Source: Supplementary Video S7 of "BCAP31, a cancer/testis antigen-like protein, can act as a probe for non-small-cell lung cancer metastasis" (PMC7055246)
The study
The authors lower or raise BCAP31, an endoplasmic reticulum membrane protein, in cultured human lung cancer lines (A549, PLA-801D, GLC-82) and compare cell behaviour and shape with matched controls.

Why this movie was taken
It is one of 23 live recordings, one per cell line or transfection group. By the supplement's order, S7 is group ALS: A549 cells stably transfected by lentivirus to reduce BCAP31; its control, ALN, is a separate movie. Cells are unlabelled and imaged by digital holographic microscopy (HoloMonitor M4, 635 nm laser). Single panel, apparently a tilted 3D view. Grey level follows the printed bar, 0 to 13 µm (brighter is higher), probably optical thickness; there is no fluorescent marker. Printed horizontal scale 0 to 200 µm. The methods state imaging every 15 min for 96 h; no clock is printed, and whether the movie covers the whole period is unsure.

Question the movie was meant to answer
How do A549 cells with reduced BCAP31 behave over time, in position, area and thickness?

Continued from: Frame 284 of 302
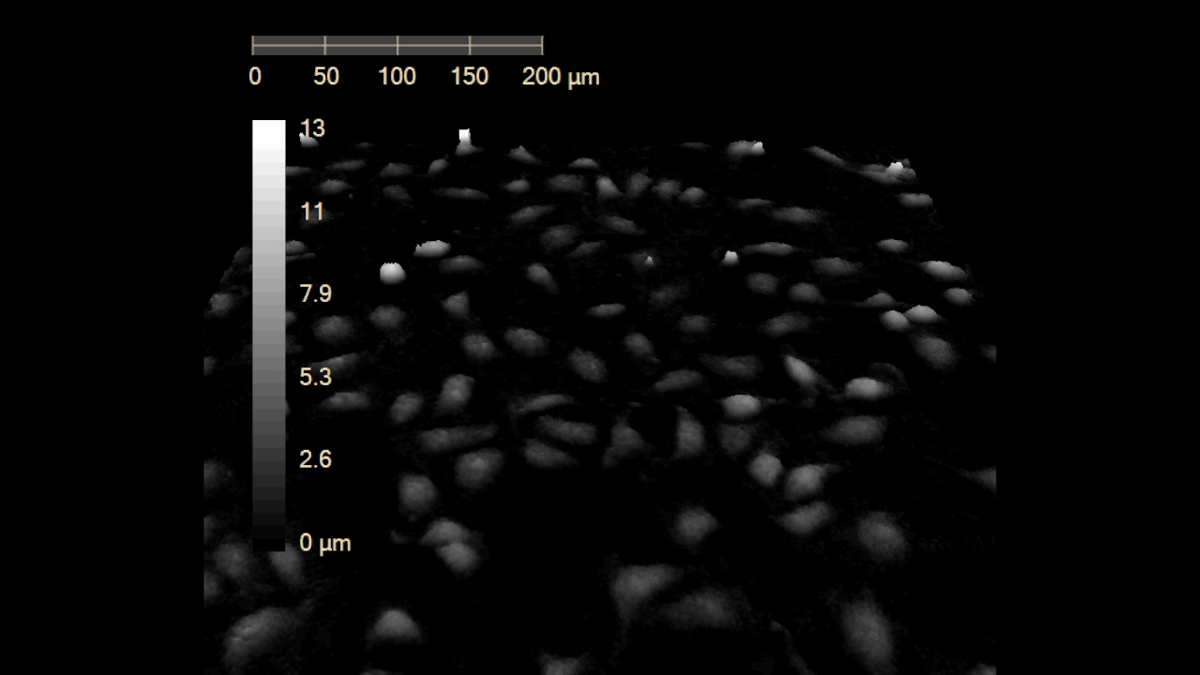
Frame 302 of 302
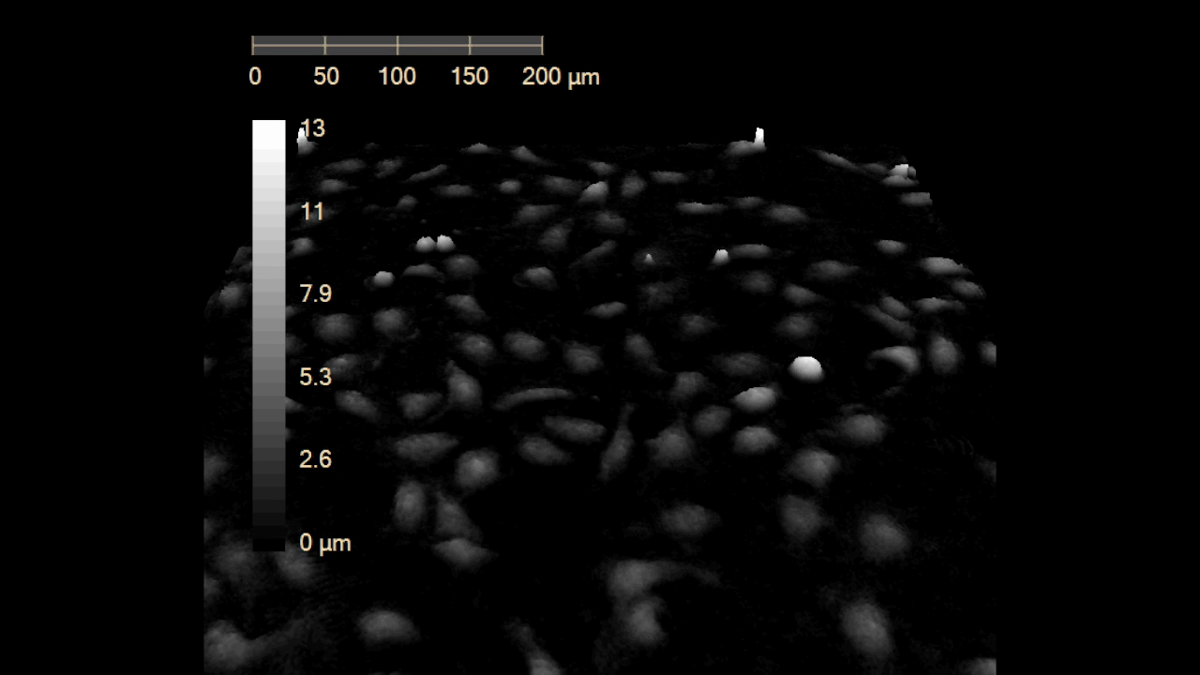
Division and crawling continue to the end of the movie. At the back left, the thick dome flagged earlier splits into two touching daughters, confirming that it was mitotic. Its neighbour, already fairly thick, then compacts into a dome and divides soon after. One of the first pair flattens while its sister stays compact, so respreading can differ even between sisters. At the right, a spindle-shaped cell stays elongated until late, then abruptly becomes one of the thickest domes; it is probably entering mitosis, but the movie ends before any split.

The cell with the curved fringe moves away and lowers into a crescent, which favours crawling over the early mitotic rounding I suggested. The slow forward pair parts and broadens, completing its delayed recovery.

Overall, the field is fuller than at the start, and these BCAP31-lowered cells still attach, migrate and divide. Whether they do so more slowly, or less often, than normal requires the ALN control.

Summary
A549 cells grow attached to the dish, and each cell cycles between two mechanical states. Between divisions it is low, spread or elongated, crawling by protrusion and rear contraction. At mitosis it probably loosens adhesions and raises cortical tension, becoming a thick dome that splits into two daughters, which then lower and respread. Each recorded image is held for six frames, giving 52 distinct images and no printed clock, so times are frame numbers.

The field starts sparse (frame 1), with early divisions before frame 26. Fading from frame 26 reversed by frame 44, so it was an imaging failure. Divisions cluster at the back left around frames 80–122, then occur across the field from about 128 to 302. Cells meet, pack and separate again, as in the central group (frames 212–284), suggesting weak cohesion. One migrating cell lost its tail, rounded and divided (frames 140–170), showing crawling giving way to mitosis. By frame 302 the counted cells have risen about 1.5-fold, with no mass detachment or death seen.

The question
Partly answered. Cells with lowered BCAP31 change position individually, with repeated elongation and shortening (frames 98–122). Projected area shrinks and apparent thickness rises at mitotic rounding, commonly to about 10–12 µm on the printed scale, then both usually reverse: the central neighbour rounds at frame 182 and divides by 194, and by 236 the central cells are low and elongated. In most divisions followed closely the dome lasted one or two recorded images. At 15 min per image the movie would span about 13 h and the cells would double in roughly 20 h, which is plausible; a 96 h span would imply a doubling time of about six days, so the movie probably covers only part of the recording. Cells crossing the field edges make this approximate.

In the ALN control movie cells also round and usually split one image later, and the count rises about 1.4-fold over a similar number of images. One field each cannot support a difference or exclude one. Other work found reduced proliferation and migration after BCAP31 knockdown in A549 (PMC8960194), so replicate fields, confirmed knockdown and cell-by-cell tracking are needed. The tilted view hampers area measurement, and brightness probably mixes height with intracellular density.

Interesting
1. Recovery after division is uneven. Some daughters spread within one interval (frames 182–194), while the front-centre pair born at frame 140 still touched and stayed thick at 194, one elongating near 206 and the other only near 242. In other cells, mitosis weakens attachment to the matrix but strengthens it to neighbours, including between daughters before spreading (PMC10104879), which could hold such pairs together. I am confident of the variation, not its cause. Paxillin and cadherin imaging in ALS and ALN would test it.

2. Compactness is not the same as mitosis. The mother of that pair was a compact oval mound from about frame 98, at 7.5–8.5 µm, and became a full, circular dome only at 128–139 before splitting at 140. Two left-centre neighbours, by contrast, sat almost still from frame 1 to about 266 without visibly dividing. I am fairly sure of both courses; whether the cells were weakly spread, resting or delayed needs FUCCI and H2B reporters.

3. A small cell behind the centre crawled until about frame 140, then halved in projected area as a lower body left it, and from 152 stayed small and nearly still to the end, slowly thickening. It could be an arrested daughter, a failing cell or a remnant; confidence is low. A narrow spike nearby, riding on other cells, may be debris. Annexin V and a caspase reporter would test for death, which matters because BCAP31 is a caspase-8 target that can become pro-apoptotic when cleaved (PMC3742741).

